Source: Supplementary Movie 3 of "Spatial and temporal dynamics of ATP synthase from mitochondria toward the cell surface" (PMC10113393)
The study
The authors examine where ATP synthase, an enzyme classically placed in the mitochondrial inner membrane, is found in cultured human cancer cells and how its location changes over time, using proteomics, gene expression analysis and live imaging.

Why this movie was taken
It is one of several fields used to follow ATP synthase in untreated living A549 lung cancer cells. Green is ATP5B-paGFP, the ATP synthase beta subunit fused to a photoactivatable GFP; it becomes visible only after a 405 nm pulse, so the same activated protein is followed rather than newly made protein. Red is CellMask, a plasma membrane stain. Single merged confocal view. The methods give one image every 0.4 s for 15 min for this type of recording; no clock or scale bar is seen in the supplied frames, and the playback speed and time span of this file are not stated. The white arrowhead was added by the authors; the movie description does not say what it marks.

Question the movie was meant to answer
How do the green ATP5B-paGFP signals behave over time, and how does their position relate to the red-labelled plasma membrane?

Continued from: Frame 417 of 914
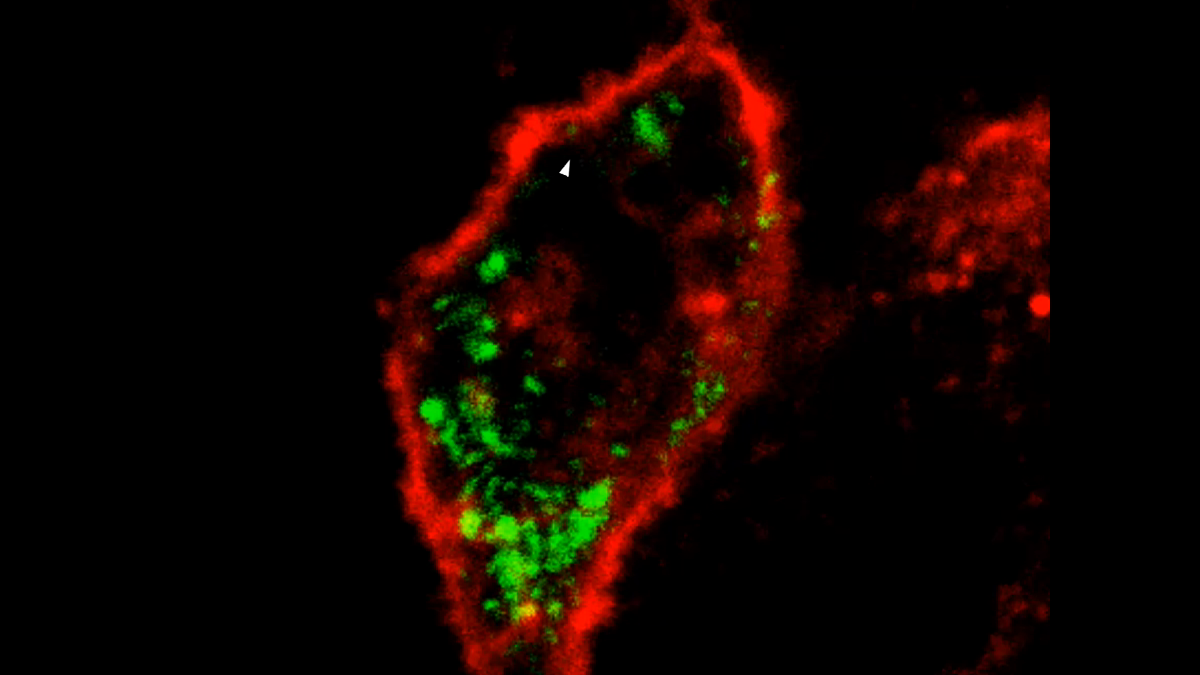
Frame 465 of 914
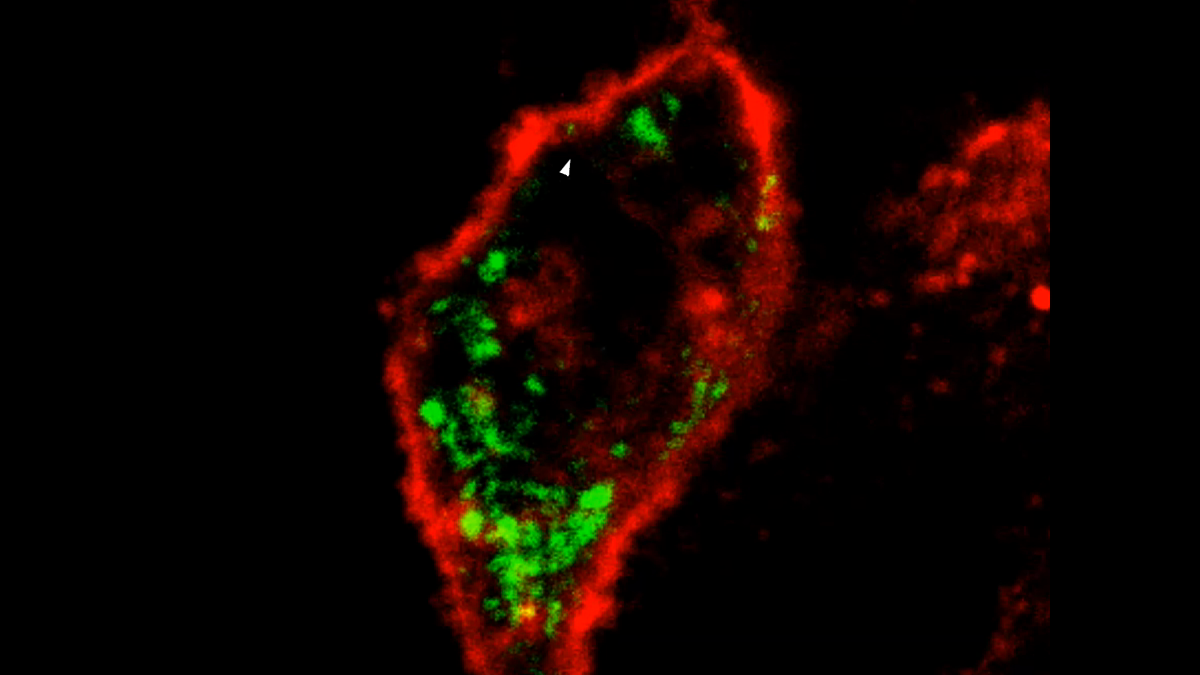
The cell keeps the arrowhead's ATP5B docked at the cortex. The punctum stays in the inner fringe of the CellMask stain, with displacement no larger than jitter, while the larger body changes outline slightly without following it. The transport seen earlier has therefore not resumed. A lasting hold after directed movement suits a small mitochondrial fragment caught on cortical cytoskeleton, although membrane-inserted protein confined to a patch could also stay put.

On the opposite flank, the two overlapping ATP5B puncta also keep their positions. The lower one dims and spreads slightly, then brightens again late in the interval, which points to tilt or focus rather than new arrival. Further along that flank, the loosened clumps become slender strands roughly parallel to the membrane, probably mitochondria turning or realigning in place. The neighbouring cell's CellMask-stained fringe keeps remodelling, yet these ATP5B positions hold. Most deeper ATP5B also stays put, so no bulk transfer to the membrane is visible.

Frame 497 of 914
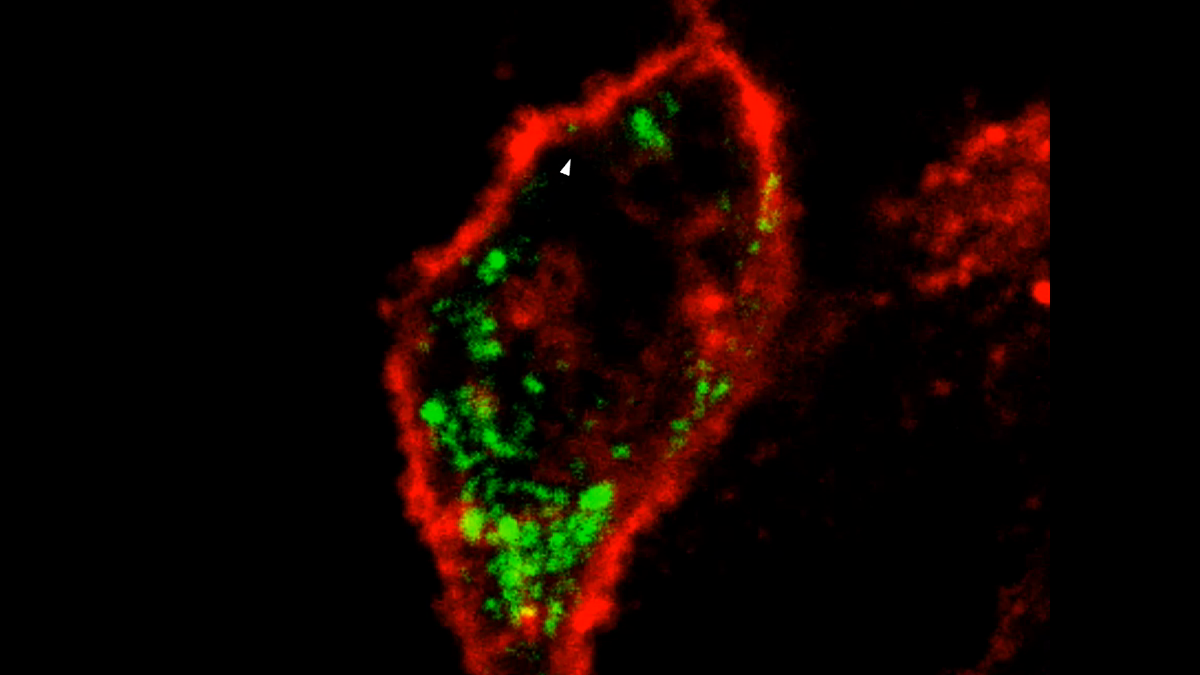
The two membrane-overlapping ATP5B puncta on the opposite flank join into one thin strand lying within the CellMask stain. The bridge is present in both new images of this interval, while the two ends stay almost in place. An earlier, partial bridge retracted, and this one also fills only the space between the same endpoints. That makes a single slender mitochondrion whose middle moves in and out of focus, or two small ones lining up end to end, more likely than ATP5B spreading freely through the membrane. Protein confined to a membrane patch remains possible, and fusion cannot be established. A neighbouring inner punctum becomes more compact without joining them.

The arrowhead's punctum stays docked in the inner fringe of the stain, moving no more than jitter. On the lower flank, the slender strands break back into separate clumps, again suggesting reversible realignment or focus change. Deeper ATP5B holds its place, so no bulk transfer to the membrane is visible.

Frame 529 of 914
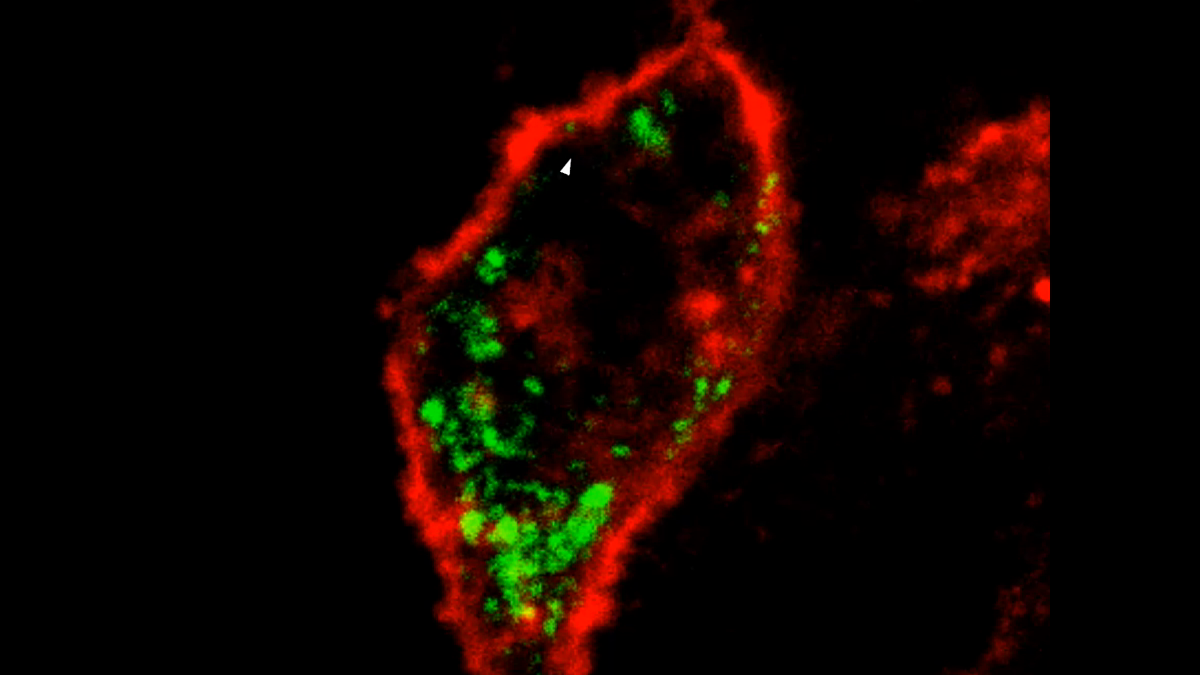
The ATP5B strand in the CellMask-stained flank breaks up again, into a row of small puncta. It is still drawn out early in the interval and is beaded by the end, with one bead between the two old endpoints, which have hardly moved. A slender mitochondrion undulating through the optical plane, or several tiny ones lined up along the cortex, would explain this; true fission is possible but cannot be told from defocus. ATP5B spreading freely in the membrane should not gather back into beads at the same sites.

Just inside this flank, a compact CellMask-positive body appears late without clear ATP5B signal, probably an endosome entering focus. It gives no sign of carrying ATP5B. The arrowhead's punctum stays docked, moving no more than jitter, and the deeper ATP5B bodies hold their places, so retention still dominates.

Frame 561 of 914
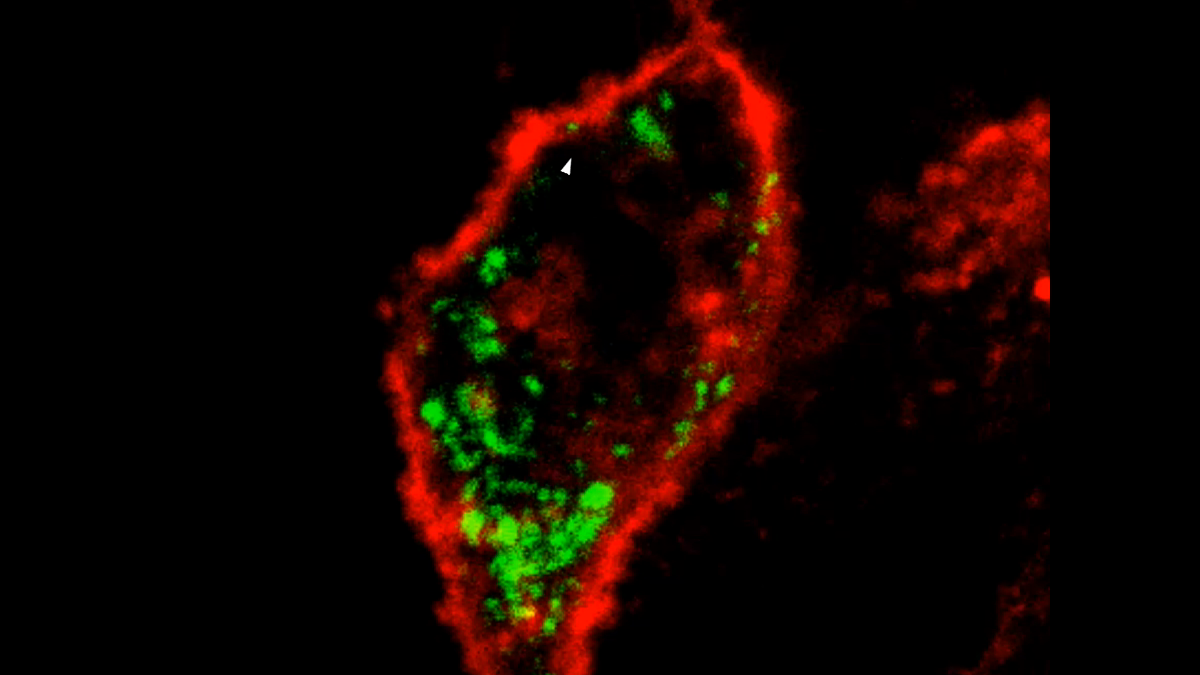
The cell still anchors its ATP5B-carrying bodies, and the changes are local. On the opposite flank, the bead between the two old endpoints fades, leaving two separate puncta overlapping CellMask at almost the same sites. Just inward, two weaker puncta become more distinct by the end of the interval, in a line slanting away from the membrane. They probably sharpened in place as small mitochondria, or parts of one, came into the optical plane; no punctum can be followed from the membrane to these sites.

Deeper in the cell, one end of a slender ATP5B strand becomes beaded late in the interval without the strand moving. Mitochondrial constriction could do this, but so could undulation through focus, and division is not shown.

The compact CellMask-positive body inside the flank is no longer distinct, as expected for an endosome leaving focus or moving on. The arrowhead's punctum stays docked, slightly clearer and moving only by jitter, so its ATP5B remains held at the cortex without demonstrable insertion.

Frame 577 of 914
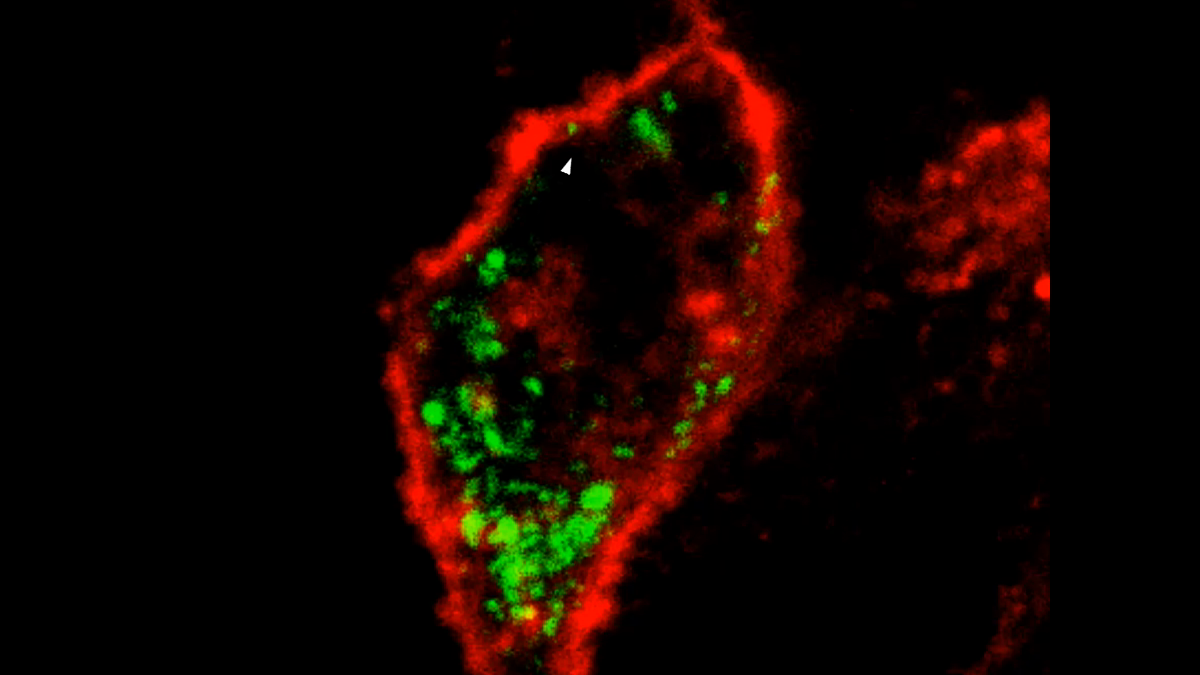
The cell keeps its ATP5B anchored, with no new transport toward or away from the membrane. The arrowhead's punctum becomes slightly clearer in the inner fringe of the CellMask stain but moves only by jitter, so it remains docked without showing insertion.

On the opposite flank, the two overlapping puncta stay in place and a faint spot between them becomes slightly clearer, while the pair that had sharpened just inward weakens, the innermost almost to nothing. None can be followed to another site, which supports small mitochondria, or parts of one, passing through focus rather than ATP5B leaving the membrane. Further along, a clump near the cortex resolves into smaller beads in place, again without a sign of lasting division.

Rounded dark spaces in the internal CellMask become clearer as well, possibly vacuoles or unstained organelles. Only one new image falls in this interval, so the order of these changes cannot be known. Small local changes in tilt or focus remain the simplest reading, while deeper ATP5B stays put.

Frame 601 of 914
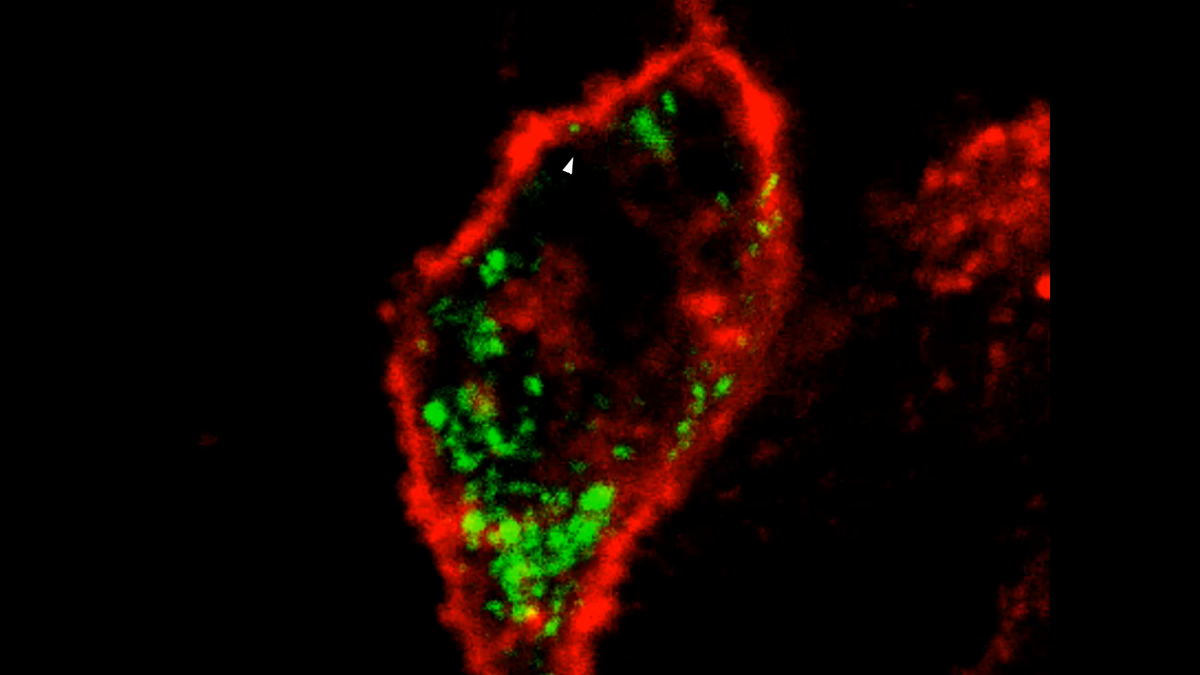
The cell keeps its ATP5B docked, with only small local adjustments. The arrowhead's punctum holds its place in the inner fringe of the CellMask stain. It shifts by only a small fraction of its own width, about as far as the cell as a whole drifts, and comes no deeper into the stain. A tethered mitochondrial fragment carried with the cell is likely, and insertion is still not shown.

On the opposite flank, the upper overlapping punctum tightens into a short, brighter rod along the membrane by the end, while its lower neighbour stays separate. A small mitochondrion turning fully into the optical plane would look this way; ATP5B spreading through the membrane should widen and fade instead.

Further inside that flank, a faint ATP5B spot stays at the edge of a CellMask-positive body, probably an endosome, and only fluctuates in brightness. This could be a mitochondrion touching the endosome or simply overlapping it; ATP5B transfer between them cannot be inferred. Deeper ATP5B stays put.

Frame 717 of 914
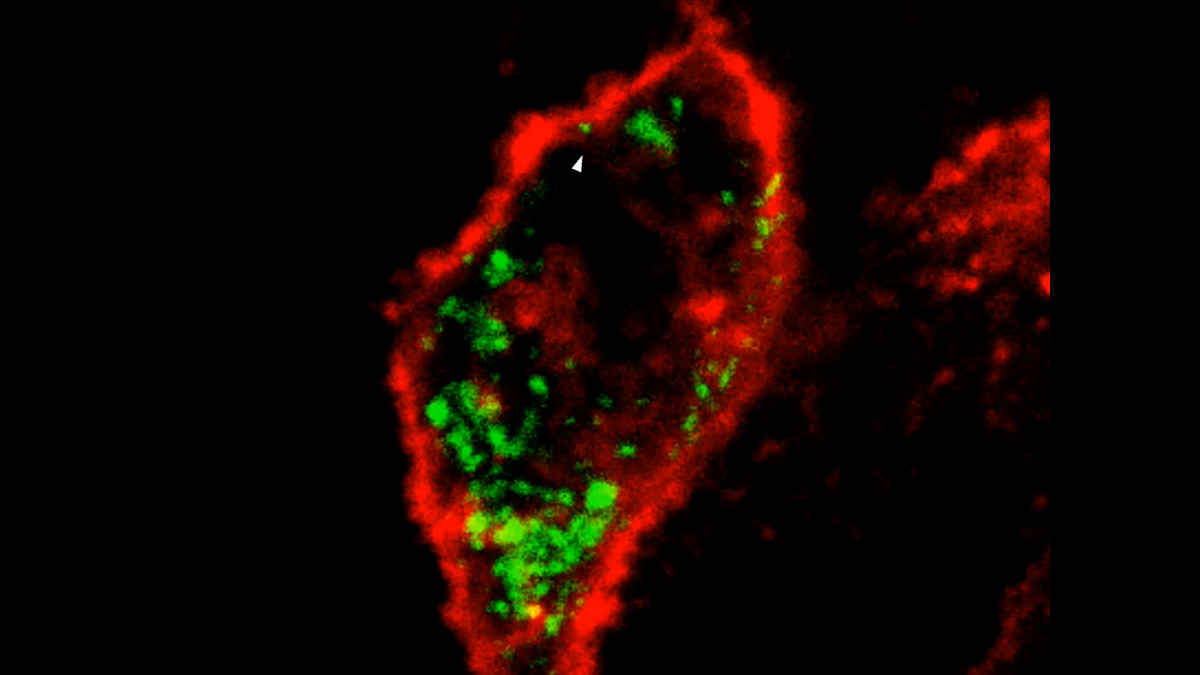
The cell moves the arrowhead's ATP5B along the cortex again, but now in reverse. The punctum creeps back toward the larger body by about its own width, gradually and mostly after the first part of the interval, while that body hardly moves. It stays compact in the inner fringe of the CellMask stain, so the earlier docking was reversible and the directional transport is not one-way. In other cells, mitochondria reverse when opposing motors or tethers take over; slow cortical flow or recoil of a tether would also fit. ATP5B drifting within a membrane patch is not excluded, but insertion is still not shown.

On the opposite flank, the overlapping puncta remain in place without spreading. Further along, a rounded body draws out late into a slender rod roughly parallel to the membrane, probably a mitochondrion turning or stretching. The neighbouring cell's CellMask-stained fringe remodels into streaks, while most deeper ATP5B here stays anchored.

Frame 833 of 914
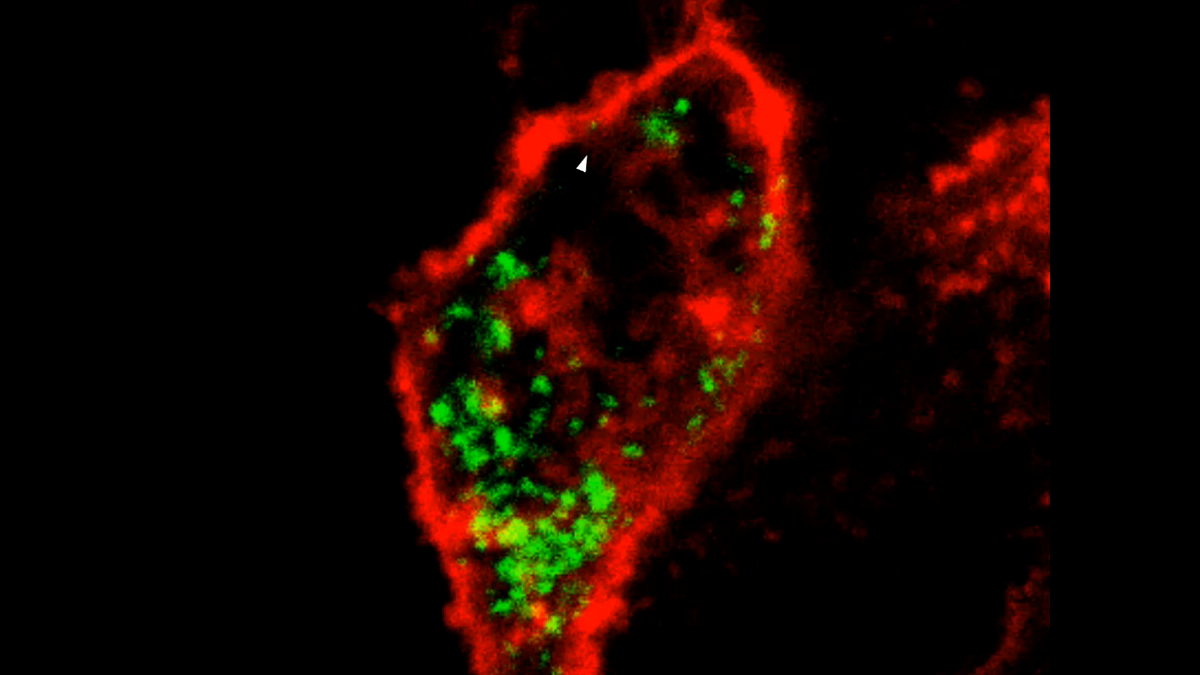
The cell keeps the arrowhead's ATP5B docked, and the creep back toward the larger body has stopped. The punctum shifts slightly, but the larger body and the nearby membrane shift the same way, so most of this is cell or stage drift rather than transport. It stays compact at first, then fades in the later half to a faint speck in the inner fringe of the CellMask stain. The larger body dims more modestly, whereas the compact punctum beside it near the pole brightens and ATP5B signal across the cell does not fade. General bleaching is therefore unlikely, and local tilt or movement through the optical plane explains the fading better than ATP5B dispersing into the membrane. Rounded dark spaces in the internal CellMask become clearer over the same period.

On the opposite flank, the upper overlapping punctum weakens from mid-interval while the lower tightens into a short, bright rod along the membrane. Tilting mitochondria could produce this; ATP5B passing between them is possible, but no path is visible. Further along, the slender rod becomes a branched cluster, another reversible rearrangement. Most deeper ATP5B remains anchored.

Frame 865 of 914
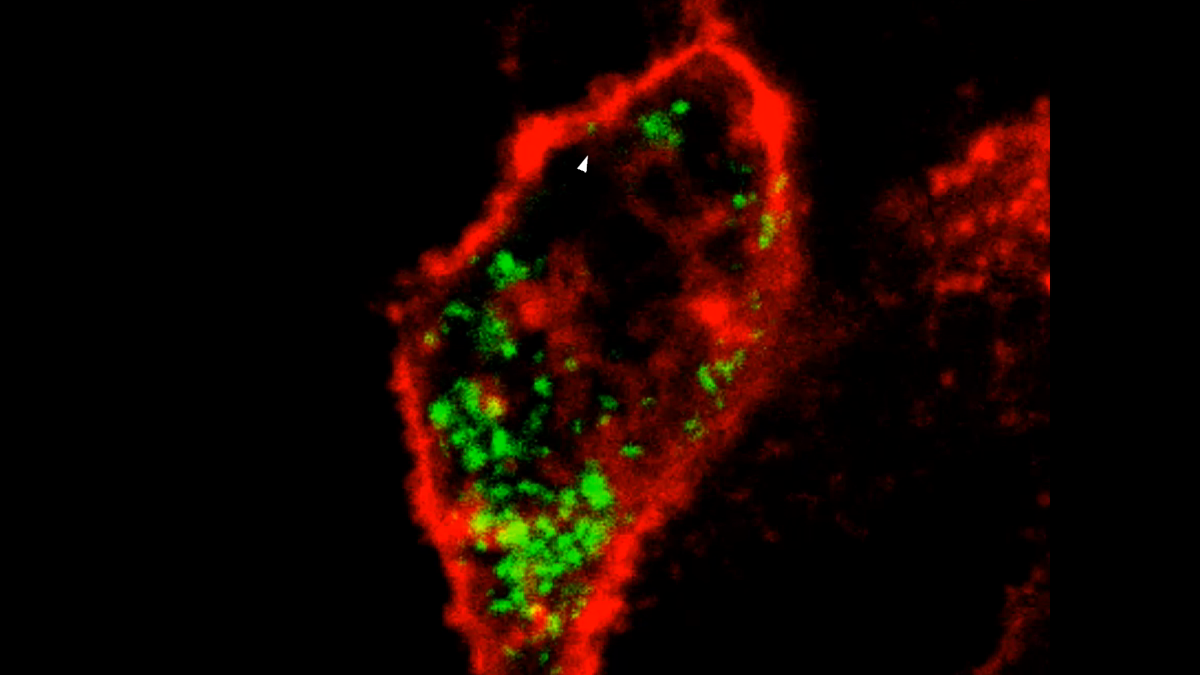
The cell keeps the arrowhead's ATP5B docked at the cortex. The punctum becomes somewhat clearer again by the later part of the interval, in nearly the same spot within the inner fringe of the CellMask stain, and the larger body also looks more compact without travelling. This partial recovery supports tilt or focus as the main cause of the last fading, since neither bleaching nor ATP5B dispersing into the membrane should reverse in place. A tethered mitochondrial fragment still fits, with insertion unproven.

On the opposite flank, the lower overlapping punctum loosens from a bright rod into a weaker, grainier patch, yet both puncta keep their sites. Farther along, the branched cluster rearranges early and ends as a short curved rod beside a slanting strand, probably mitochondria bending or turning locally. Most deeper ATP5B stays anchored, so the cell shows small reversible rearrangements near the membrane rather than accumulation of ATP5B there.

